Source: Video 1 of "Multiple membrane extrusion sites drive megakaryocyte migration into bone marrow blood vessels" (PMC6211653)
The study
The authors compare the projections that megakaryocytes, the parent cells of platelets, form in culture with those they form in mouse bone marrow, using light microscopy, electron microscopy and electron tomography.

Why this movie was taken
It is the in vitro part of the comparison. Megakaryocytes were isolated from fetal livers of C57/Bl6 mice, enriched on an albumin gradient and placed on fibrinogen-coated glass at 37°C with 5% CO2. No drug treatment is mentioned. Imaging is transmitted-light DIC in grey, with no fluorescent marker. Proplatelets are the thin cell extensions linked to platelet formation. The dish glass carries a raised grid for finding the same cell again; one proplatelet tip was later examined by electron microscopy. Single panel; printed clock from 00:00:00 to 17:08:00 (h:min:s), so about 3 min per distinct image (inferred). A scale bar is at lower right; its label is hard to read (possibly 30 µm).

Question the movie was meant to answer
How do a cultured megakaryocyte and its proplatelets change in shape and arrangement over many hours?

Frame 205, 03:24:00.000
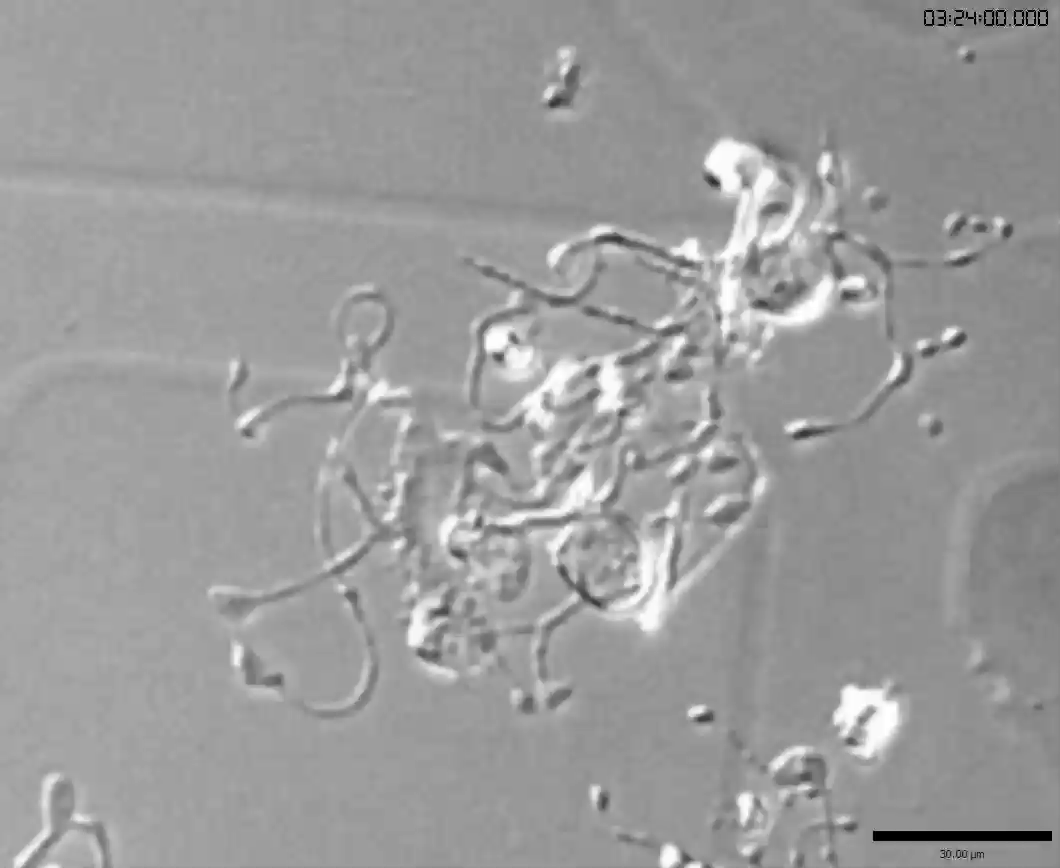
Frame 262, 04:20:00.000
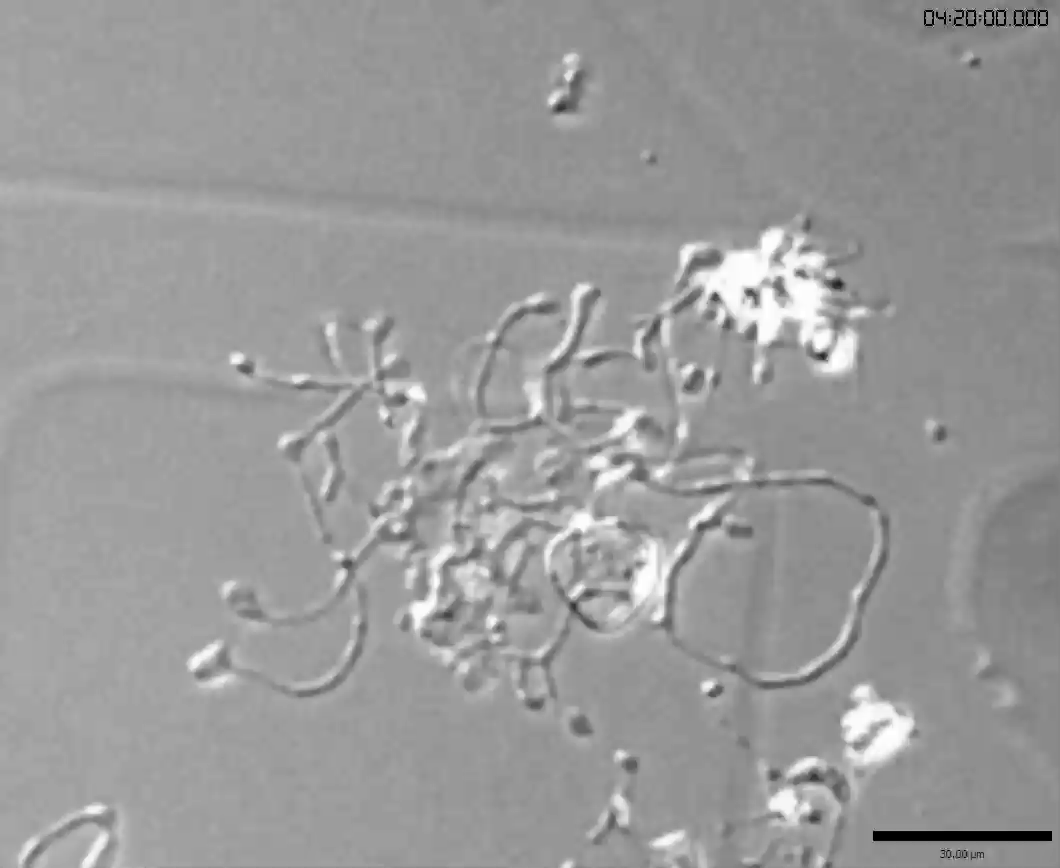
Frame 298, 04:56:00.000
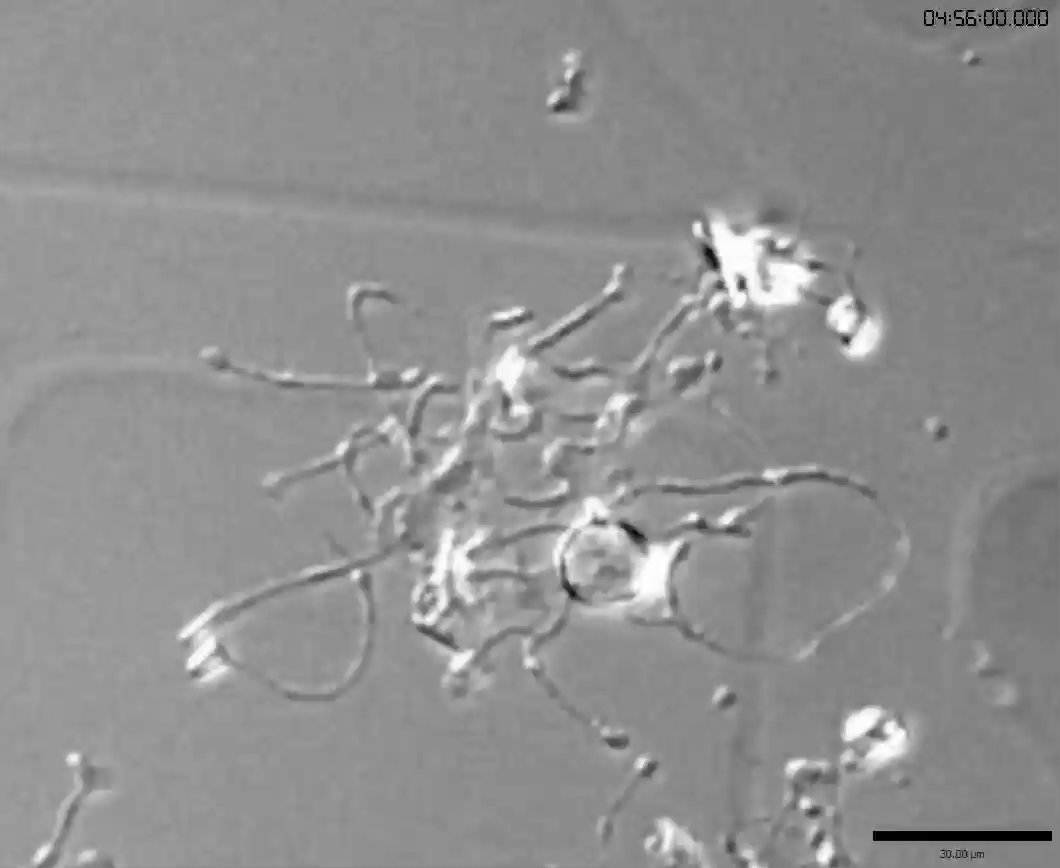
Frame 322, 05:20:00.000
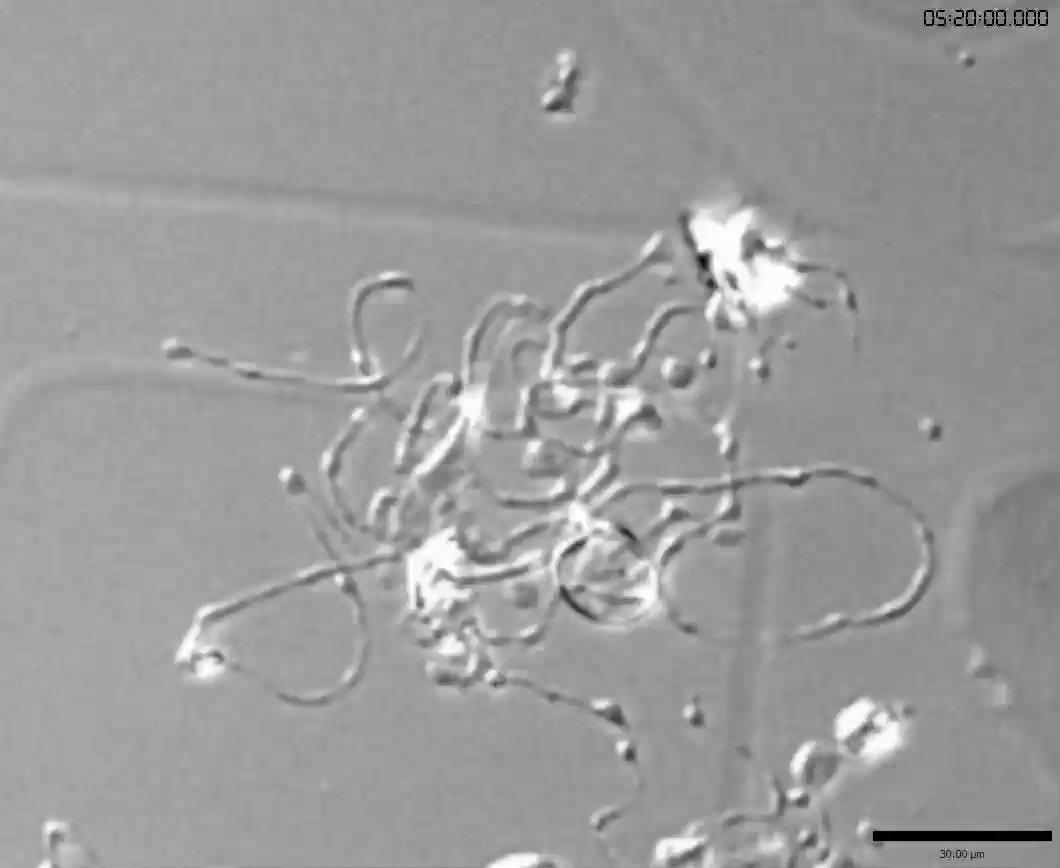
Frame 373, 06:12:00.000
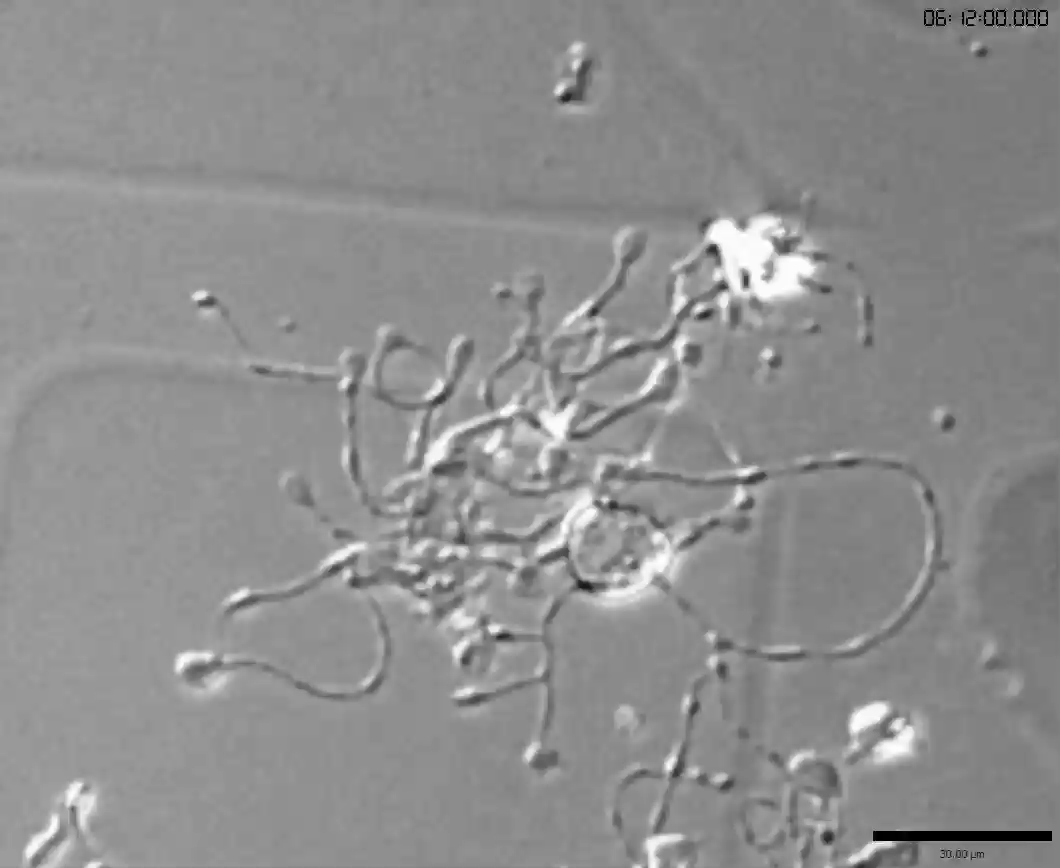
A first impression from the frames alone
A megakaryocyte that had already made proplatelets packs them back into a compact body, waits for hours, then extends again. Seen: at 03:24 the upper cell has arching shafts and a far-side branch. By 03:56 it is a tight refractile ball. It stays compact with short knobs until about 06:32, puts out a looped projection by 07:04, and by 08:06 is a small granular remnant beside long smooth shafts. The longest of these later reaches about 60 µm. Established: proplatelet formation is usually described as a terminal, forward process, with actomyosin opposing extension. Inference: the cell may switch reversibly between a contractile and an extending state, with membrane and microtubule bundles stored intact during compaction. The second round seems to give straighter, longer shafts than the first, so repacking may reset the architecture. A dying or detaching cell would not be expected to recover like this.

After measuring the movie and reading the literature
A collapsed platelet-making cell does not extend again
One platelet-forming cell pulls in abruptly and lies nearly still for about two hours before breaking up, and the long strand that later seems to grow from it can be followed past it into the neighbouring network.

Two tests that would settle this, a cell label and a death dye, cannot be run: the movie is unlabelled DIC, and it holds one such body.

The reader proposed that a megakaryocyte packed its proplatelets back into a ball, rested for hours, and extended a second, straighter set. The first half is in the pixels. The second is probably mistaken ownership.

The upper cell has arching shafts until about 03:32. By the next kept frame it is a bright clump, and within about ten minutes its far-side branch has been pulled in or broken away. For about an hour it carries short knobs and thin fibres, so it is not inert at once. From about 05:00 to 06:50 its texture is nearly as reproducible over ten minutes as debris stuck to the glass, 0.92-0.93 against 0.90-0.94, while shafts alongside score 0.32-0.34. Excluding clipped pixels gives 0.83-0.84 for the body and 0.39-0.42 for shafts. Against an inert body, the remnant is less still after 14 h and has changed shape. Death is an inference, at about 65%.

The apparent new projection starts as a knob at the body's north-west edge at about 06:32-06:44, where a shaft from the south-west already arrives. For roughly forty minutes the saturated edge hides its origin. By frames 449-455 the rod lies across that edge with its lower end visible outside the body, on the south-west side, and from 07:38 to 07:44 it is one continuous shaft. With the body masked out, the path from tip to south-west network has no low-contrast gap longer than 5 px in 9 of 10 frames; the tenth has 11 px. Control starts in empty background never had less than 13 px. In four frames the path partly borrows a neighbouring strand. A second shaft that touched the body later ends free beside it. The body breaks up at about 07:46-08:00 and stays granular.

Who first made the south-west shafts remains open. Some ran from the upper body before collapse, and one still joined it afterwards. They may be stranded proplatelets of the upper cell or the neighbour's; either way they were not re-extruded from the compact body.

Figure 2A of the source paper shows the upper body at several stages without comment, and the legend describes only extension. The nearest paper opened, PMC7589885, reports cells that die after retracting proplatelet-like extensions, under PAK1 depletion or deacetylase inhibition. A collapsed megakaryocyte overgrown by nearby proplatelets is an ordinary reading, and nothing new is established.

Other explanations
1. True repacking and a second extension by the upper body (about 5%). For: the knob first appears at the body's edge and the body loses its bulk as shafts lengthen. Against: lower end of the rod outside the body, path to the SW network with the body masked, body nearly still beforehand.
2. The SW shafts are stranded proplatelets of the upper cell that keep elongating (about 25-30%, compatible with the main claim that they do not come out of the body). For: shafts ran from the upper body SW before collapse and one bridges at frame 223. Against: nothing decisive; ownership is unlabelled.
3. Upper and lower parts are one megakaryocyte, as 'a megakaryocyte' in the legend implies (about 15%). The event would be loss of one lobe, still not re-extension from it.
4. The body is alive but quiescent (about 35%). For: late reshaping. Against: stillness, break-up to a granular remnant. It would not rescue the re-extension claim.
5. Focus or clipping artefact (<3%): clipping is real, but the stillness result holds with clipped pixels excluded and the fiducial stays stable.

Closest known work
PMC7589885 (passages opened), the nearest: on live imaging, some PAK1-depleted cells that had begun to elongate proplatelet-like extensions died after retracting them; with HDAC6 inhibitors many extensions retracted after 8-10 h and cell death occurred. Same: retraction then death. Differs: cell model with depletion or drug; here an untreated fetal liver megakaryocyte, death unproven.
PMC6194603 (passages opened): tubastatin caused retraction and widening of proplatelets in mouse liver-derived megakaryocytes on fibrinogen. Same: cell type and substrate. Differs: drug; no compact wait and regrowth in the passages read.
PMC7589436 (passages opened): review of Bcl-xL and megakaryocyte survival; background only.
PMC4397066 (passages opened): apoptosis and proplatelet formation; no matching retraction in the passages read.
Other hits were seen only as titles and openings; none described repacking then re-extension. The search does not reach all of the older literature.
Left as new: nothing established; one untreated cell that collapses, unexplained.

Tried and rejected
Whole-window texture area merges body and shafts, so only the saturated count was used. Least-cost path from tip to body was not decisive: shafts lie next to the body and debris bridges the gap, so it neither supports nor excludes contact. The first path test lacked a negative control; it was added, and the 11 px gap at frame 561 comes close to the control minimum of 14 px there. Raw correlation could be inflated by clipping (the clipped body scored 0.73 even while active before collapse), so it was repeated without clipped pixels. Straightness of first and second rounds was not measured: the second round is not from the same body. Video 4 is too short and a different preparation. The figure legend gives a 50 µm bar, the movie 30 µm; lengths use the movie bar.

